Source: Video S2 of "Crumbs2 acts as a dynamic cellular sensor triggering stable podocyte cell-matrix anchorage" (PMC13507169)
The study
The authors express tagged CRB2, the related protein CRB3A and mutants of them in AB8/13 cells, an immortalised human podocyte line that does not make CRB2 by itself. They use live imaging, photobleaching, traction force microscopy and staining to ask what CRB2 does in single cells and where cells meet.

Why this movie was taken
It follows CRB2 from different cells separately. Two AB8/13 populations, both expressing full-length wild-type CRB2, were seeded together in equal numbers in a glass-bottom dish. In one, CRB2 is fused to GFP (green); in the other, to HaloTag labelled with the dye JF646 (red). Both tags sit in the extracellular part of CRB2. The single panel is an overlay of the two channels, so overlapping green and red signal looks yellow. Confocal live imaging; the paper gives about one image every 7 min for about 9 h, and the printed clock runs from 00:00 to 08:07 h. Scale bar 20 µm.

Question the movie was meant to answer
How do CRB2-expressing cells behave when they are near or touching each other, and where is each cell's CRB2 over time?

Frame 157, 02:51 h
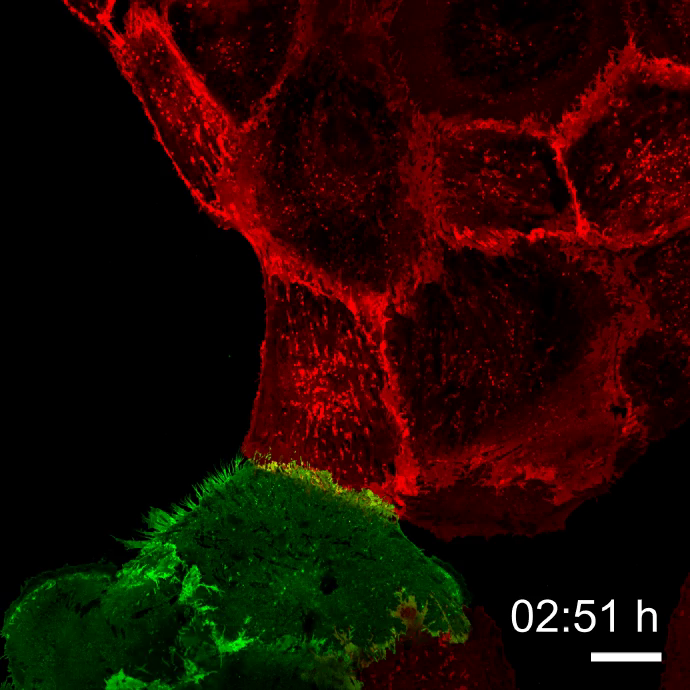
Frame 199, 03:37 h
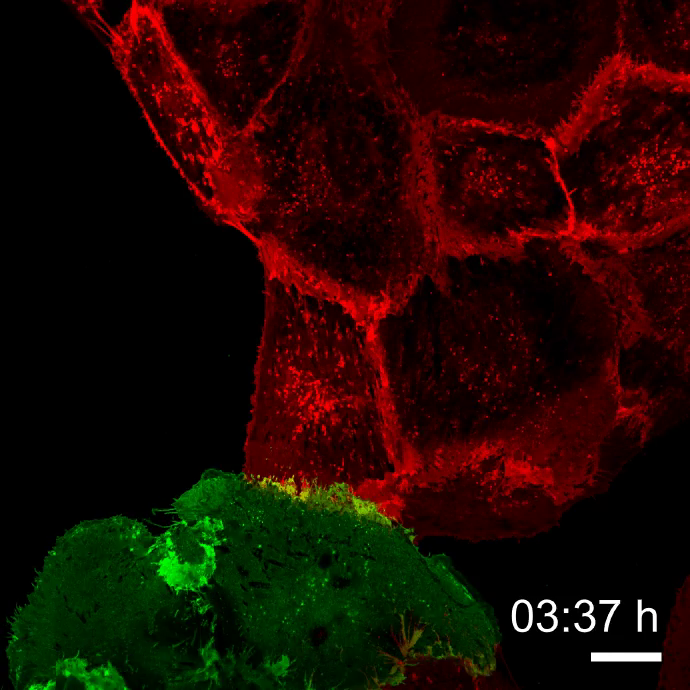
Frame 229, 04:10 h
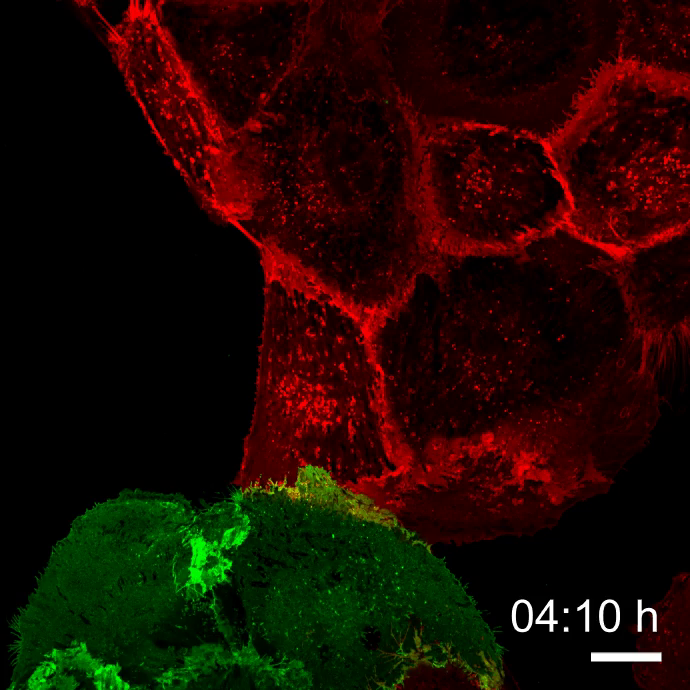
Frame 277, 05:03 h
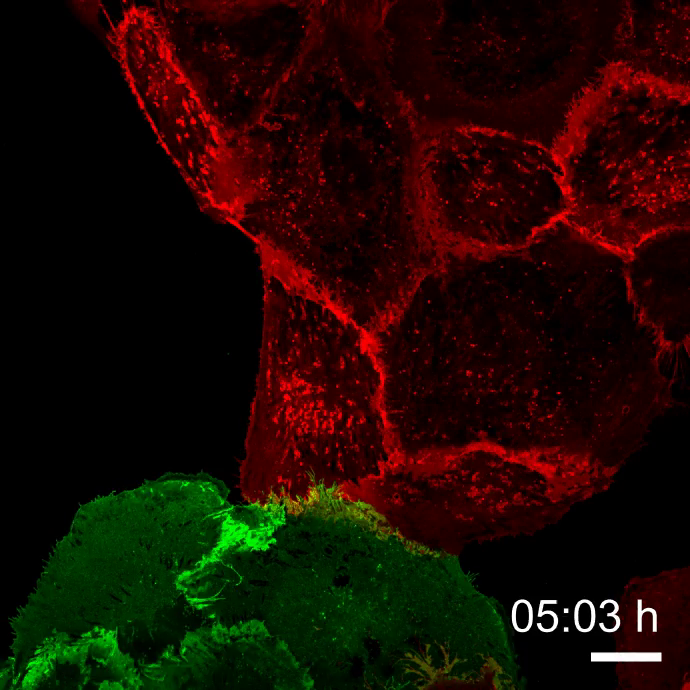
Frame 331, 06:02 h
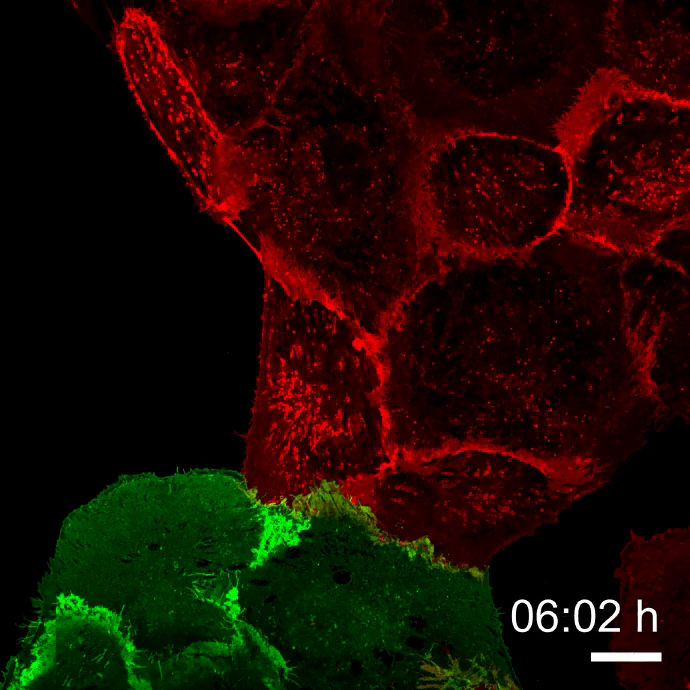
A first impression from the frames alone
A branched, tree-like array of fibres carrying both CRB2 pools persists for hours on the GFP side. Seen: as the dim Halo border recedes, radiating and then branched fibres with both signals remain within the GFP territory, with the pattern still present around 06:02 and almost gone by 07:08. Known: retraction fibres can branch and can bear migrasomes, but the combs on free edges in this movie are mostly straight, parallel and replaced within tens of minutes. Inference: these may be Halo membrane tubes held, wrapped or invaginated by the GFP cell, which could be removed by being pulled back, broken off or engulfed. A local GFP rise along each fibre would suggest wrapping rather than simple stacking.

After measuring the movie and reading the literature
Retreating cell leaves branched, two-colour contact fingers
In one filmed event, a kidney cell draws back from its neighbour and its thin edge breaks into branched fingers that mostly carry both cells' CRB2; each pattern lasts about an hour and is replaced as the border retreats.

When two adherent cells part, their overlapping edges may separate cleanly or tear into strands. This movie contains one two-colour example, and what holds the strands is untested: there is no depth information, no electron microscopy and no matched withdrawal from a cell lacking CRB2.

What is seen: a dim Halo cell overlaps a GFP cell from the start. Between about 02:10 and 03:05 its overlapping sheet breaks into radiating, then branched fingers rooted at its edge. Most carry both CRB2 pools. GFP on the fibres is on average twice that of the nearby membrane, above it at 31 of 31 time points, and raised in 217 of 245 fibre objects. Masks moved elsewhere in the cell give 0.9, and compression or bleed-through is too small to explain thick fibres.

Three results weaken the reading. Against GFP membrane farther away the rise is only 1.6-fold, and absent in one frame. A median of 7%, and up to 36%, of fibre pixels are red-only, in dark holes of the GFP sheet. And the GFP rise fits both gathering of CRB2 at a contact and folding of GFP membrane round the fibre.

"Persists for hours" is wrong for any one pattern. Structures of this kind are present for about four hours, but the shape is close to control after about 53-79 minutes, even allowing it to slide. The vanishing before 07:08 is confounded, because the array reaches the bottom of the image. Red specks do not increase over a control area, so engulfment is not shown.

Among five other movies, one has a similar tree: in Video S3 a CRB2-GFP cell rounding for division leaves it on an mCherry neighbour without CRB2, for about 70 minutes. This single event shows that branching and roughly hour-long survival do not need CRB2 on both sides. No mCherry displacement was found there, a weak test of wrapping. Sampled roundings in the CRB3A and CRB3 deltaICD movies left fibres on bare ground and no tree on a neighbour, but their geometry differs.

The paper reports two-colour enrichment and microvilli at first contact. Its Fig. 7B shows this array, uncommented, in the corner of the 03:44 panel. The nearest known structure opened is the endothelial cadherin finger wrapped by a follower cell; stabilised cytonemes and retraction fibres with migrasomes are related.

I conclude: one new instance of contact-anchored retraction fibres, with both cells' CRB2 on most of them. Wrapping is possible and untested.

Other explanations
(1) GFP membrane wraps or invaginates round Halo tubes, about 35%, may coexist with the best explanation. For: local GFP rise. Neutral or against: recruitment predicts the same; no z data; in Video S3 mCherry is not reduced along the tree (on/ring 0.91-1.13), a weak test with no positive control and in a CRB2-negative neighbour.
(2) Red fibre stacked on an even green sheet, about 5% for most fibres. Against: GFP rise and shifted-mask control. One frame has on/far of only 1.01.
(3) Codec or bleed-through, under 3% for thick fibres; not excluded for each 1-2 px line.
(4) Fibres on glass under lifted or absent GFP membrane: plausible for the red-only minority. The holes could also be adhesion sites, which exclude CRB2; untested.
(5) Engulfment or transfer of Halo membrane: about 10%. Specks seen by eye but no increase over control, and the array leaves the field.

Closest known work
PMC13404086 (opened, passages): nearest. Endothelial cadherin fingers are double-membrane tubes from a leader wrapped by a follower, shown by FIB-SEM. Same possible geometry; differs in protein, cell type and in proving wrapping.
PMC8131103 (opened, passages): trans-homophilic Ihog stabilises cytonemes; same principle, different protein, with functional tests.
PMC9023195 (opened, passages): retraction fibres, migrasomes, podocyte release and uptake by neighbours; no two-cell adhesion protein on fibres in the passages read.
PMC13507169 (opened): same movie; contact enrichment, not the parting structure.
PMC9780758 (opened, passages): CRB2 variants; no such structure found.
PMC5557494 (abstract only): cross-over endocytosis of claudins. Hayer 2016, PMC6159904: not available.
Left as new: one example of both cells' CRB2 along branched fingers during parting.

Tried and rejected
Codec artefact and bleed-through: too small for thick fibres. Even stacking: rejected for most fibres, not the red-only ones. One array lasting hours, or sliding intact: rejected by overlap with and without shift. Rising red specks as engulfment: none. mCherry displacement as a wrapping test: none found, no positive control. CRB2 needed on both sides for branching: contradicted by 1 event in Video S3. CRB2 needed in the retracting cell: not shown; no tree in the sampled S4 and S5 roundings, but those fibres were mainly on bare ground. Cropped masks in checks: replaced by a check.

